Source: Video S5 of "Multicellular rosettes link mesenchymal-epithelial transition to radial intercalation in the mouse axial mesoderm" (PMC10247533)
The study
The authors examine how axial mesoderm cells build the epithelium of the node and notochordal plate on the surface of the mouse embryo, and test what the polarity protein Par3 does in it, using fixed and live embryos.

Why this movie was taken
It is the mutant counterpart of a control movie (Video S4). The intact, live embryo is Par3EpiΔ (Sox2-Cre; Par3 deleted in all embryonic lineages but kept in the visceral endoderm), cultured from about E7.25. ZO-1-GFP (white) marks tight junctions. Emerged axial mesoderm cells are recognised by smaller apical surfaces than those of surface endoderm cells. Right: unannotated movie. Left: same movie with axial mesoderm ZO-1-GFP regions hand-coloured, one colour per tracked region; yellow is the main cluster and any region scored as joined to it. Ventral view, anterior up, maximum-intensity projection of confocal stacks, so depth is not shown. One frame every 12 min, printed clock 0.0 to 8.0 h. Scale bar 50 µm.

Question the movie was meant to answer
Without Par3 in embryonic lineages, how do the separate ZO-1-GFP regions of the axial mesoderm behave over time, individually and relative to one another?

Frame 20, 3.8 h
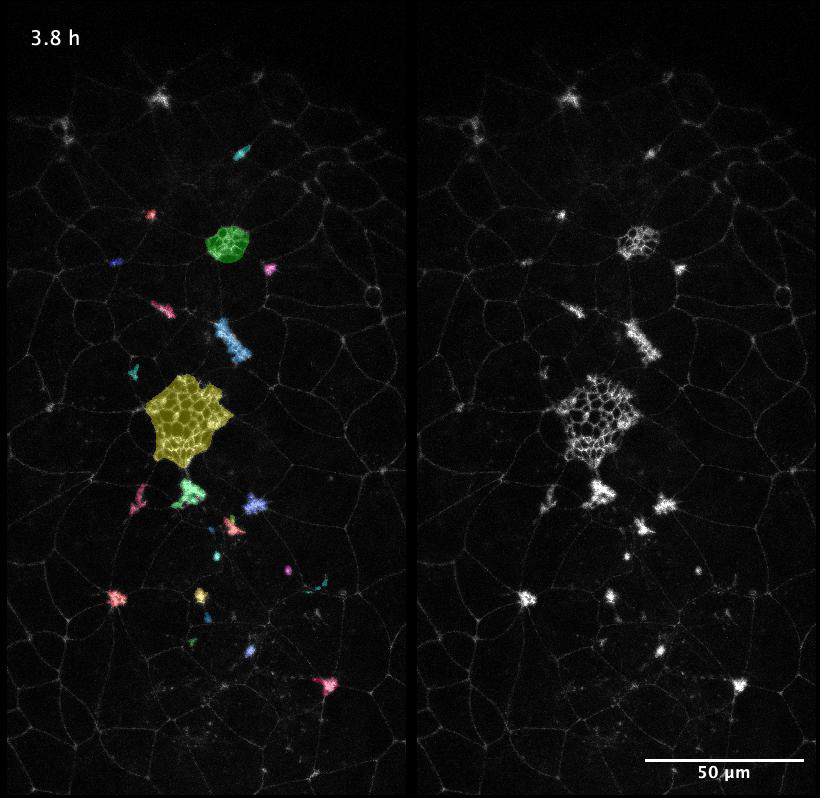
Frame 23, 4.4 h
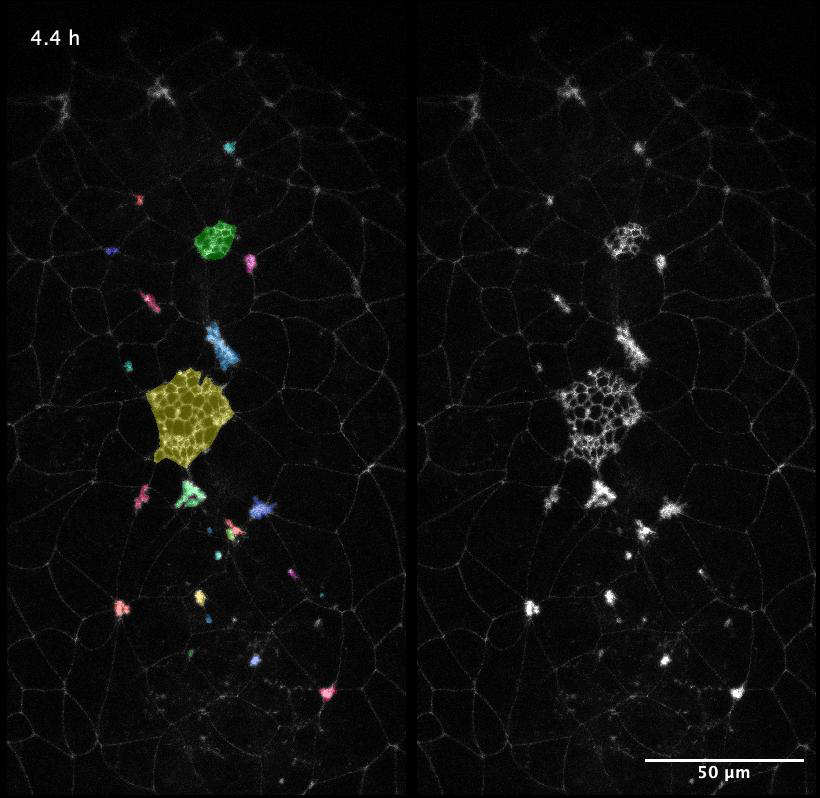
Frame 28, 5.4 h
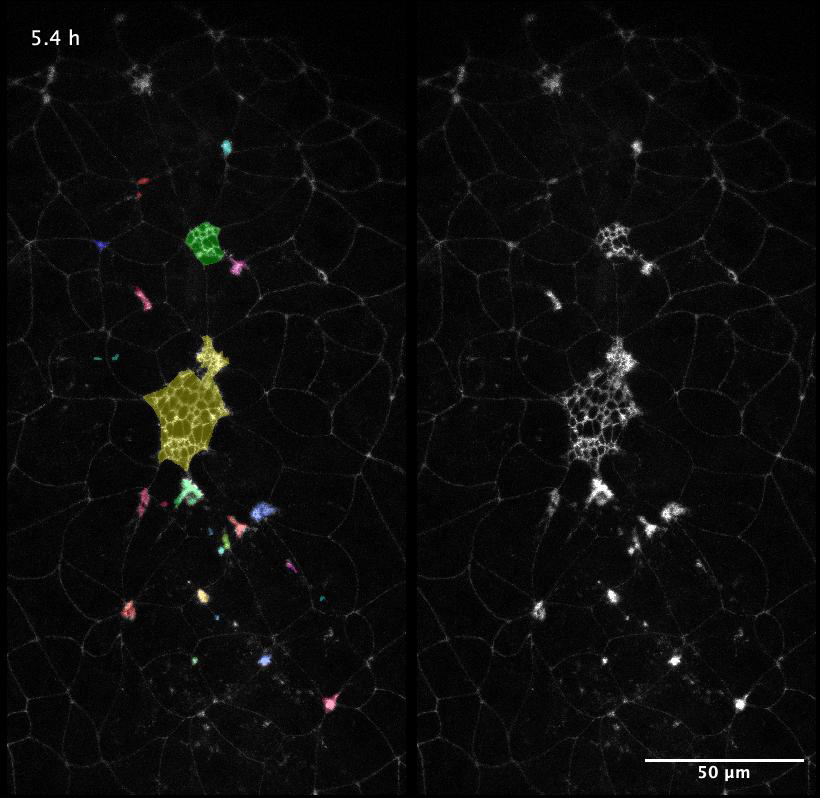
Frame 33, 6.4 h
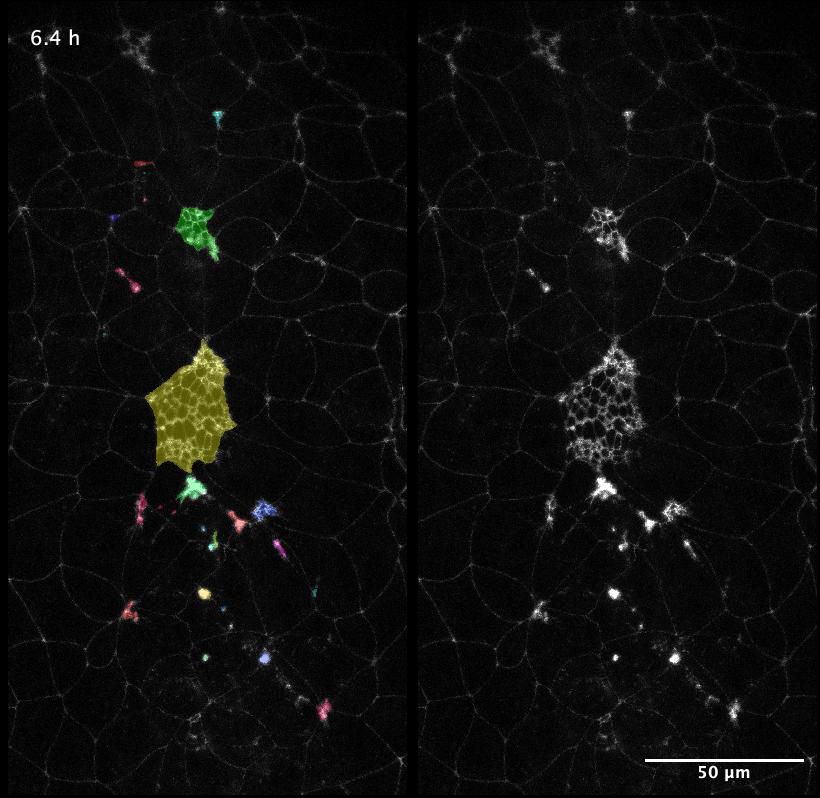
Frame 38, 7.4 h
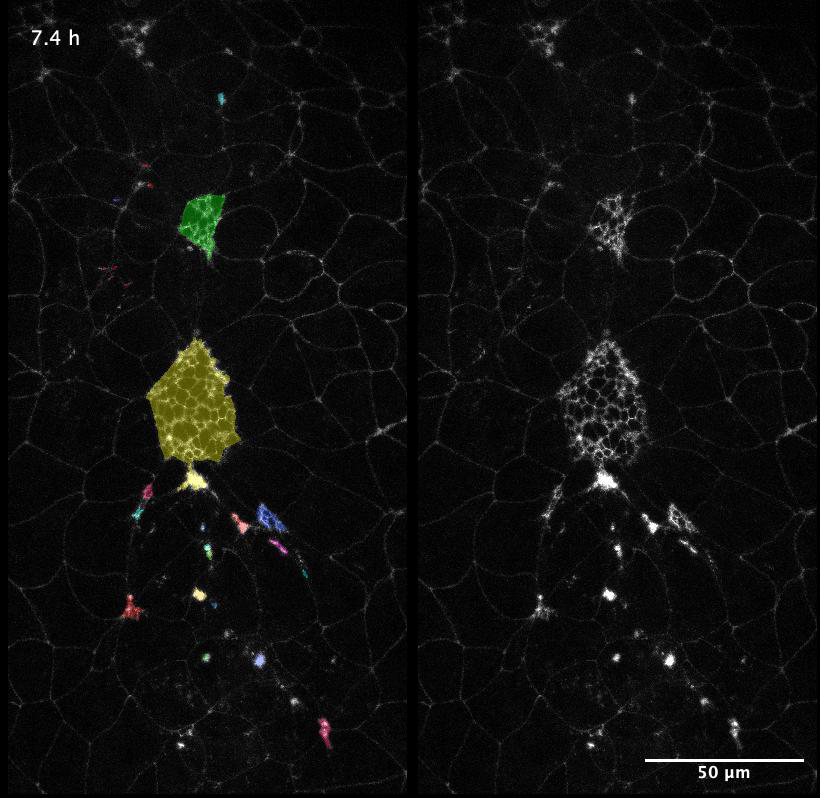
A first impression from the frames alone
Aborted apical opening: a ring with a dim centre forms, then recloses before capture. Seen: the patch shows a triangular outline around a dark centre from about 3.8 h to 5.4 h, then becomes solid and intensely ZO-1-rich by about 6.0 to 6.4 h, and is captured in that compact state. Inference: apical opening is reversible without Par3, and neither opening nor being open is needed for union. The ring might instead enclose a tiny endoderm apex that was squeezed out, in which case its closure would have removed an obstacle to joining.

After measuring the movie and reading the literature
Ring may be a folding arm, not reopening
In one mouse embryo lacking Par3, one small patch of junction protein briefly looks like a ring, perhaps because an arm folds back around a gap that later fills; whether a cell surface also opened and shut cannot be decided from this movie.

Three tests that would decide this cannot be run: depth from the stack, an apical marker, and a second mutant movie. A fourth, whether the ring's dim centre is continuous with the gap outside the patch, I ran, and it was inconclusive. So the claim is narrow: one patch in one mutant embryo.

The ring itself is real. A small branched patch behind the main cluster encloses a dim spot in 10 of 10 frames from 3.8 to 5.6 h, up to 47 grey levels deep and about 3.7 square micrometres, and the same detector finds cell outlines in the main cluster. Field sharpness and brightness are steady.

The first reader's sequence needs changing at both ends. Before the ring, from 0.2 to 1.8 h, the patch has separate arms around an open bay. The lower arm's bright tip then moves from 6.0 to 3.1-3.5 micrometres from the body while the bay fills. Afterwards, the ring becomes an open-sided cleft near 5.8 to 6.2 h, and the tip merges into the body by 6.6 to 6.8 h, later than stated.

I favour arm folding and fusion, at about 50%. Against it, the spot had nearly filled by 3.4 h and then darkened again, from 100 to 56 by 4.8 h, as the tip backed away slightly. A brief partial opening that failed is therefore possible, at about 18%. A deeper blob passing behind the patch, or a trapped endoderm corner, also remains possible.

Nothing ties the event to Par3. One of two control patches viewed closely, in Video S4, curls and shows a dim centre at frames 11 and 13, but that ring is shorter, shallower at frame 12 and brighter inside. It shows that a similar shape can arise with Par3 present, not that it is equally common.

The link with joining is weak too. The patch is recoloured as joined at 6.8 h, with the thin link hardly brighter than before; it thickens at 7.6 to 8.0 h and lies on the opposite side from the ring.

Figure 5F prints this patch without comment. The paper already counts unions of solid pre-clusters and reports poor apical expansion or stability without Par3; Figures 4 and S7 add reduced cell areas and fewer lumens. The nearest paper I opened is the source itself; a liver-cell study also links Par3 to lumen formation. What is left as new is only this ring's time course, most likely ordinary remodelling of a branched patch.

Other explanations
1. Partial apical or lumen opening that then collapses, about 18%. For: real renewed darkening over seven frames, area about 3.7 um2 within the mutant emerged-cell range plotted in Fig. 5H. Against: bay precedes it, centre lit above typical emerged cells, open-sided end. Needs aPKC, Pals1 or podocalyxin; not runnable here.
2. Depth overlay, a separate deeper blob passing behind, about 17%. For: maximum projection. Against: blob is joined to the patch as an arm before 1.8 h. Needs the stack; not runnable.
3. Trapped surface endoderm corner squeezed out, about 12%. For: outside bay bordered by endoderm junctions. Against: no thin endoderm outline resolved inside; ring is posterior while the link is anterior, so its closure removed no visible obstacle. Needs a membrane label.
4. Noise, field defocus or gain, about 3%: ten consecutive detections, steady field sharpness.

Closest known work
Nearest opened: PMC10247533 (source). Same movie and patch; reports pre-cluster coalescence and poor apical expansion or stability. Left as new: only the undescribed time course of this one ring. PMC8637150 (opened as passages): Par3 depletion blocks lumen formation in HepG2 cells; related requirement, but no ring that opens and recloses in the passages read. PMC12274442 (opened by word search): Xenopus apical emergence; no passage on retraction or collapse returned apart from references. PMC5589913 (abstract only): reversals without Rab35 in fly cell contacts; analogous idea only. Six searches gave no direct match.

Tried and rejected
Field defocus, gain and noise: rejected. My earlier statement that the centre can be followed from bay to ring: withdrawn, since the connectivity test was inconclusive. My earlier use of Video S4 as an equal control: narrowed, because that ring is shorter, interrupted and brighter. Automatic hole counts over all patches were not used for comparing genotypes: they mix mesh expansion, mixed tracks and the scale bar. After frame 33 the blob tracker climbs into the body, so later distances are not meaningful.

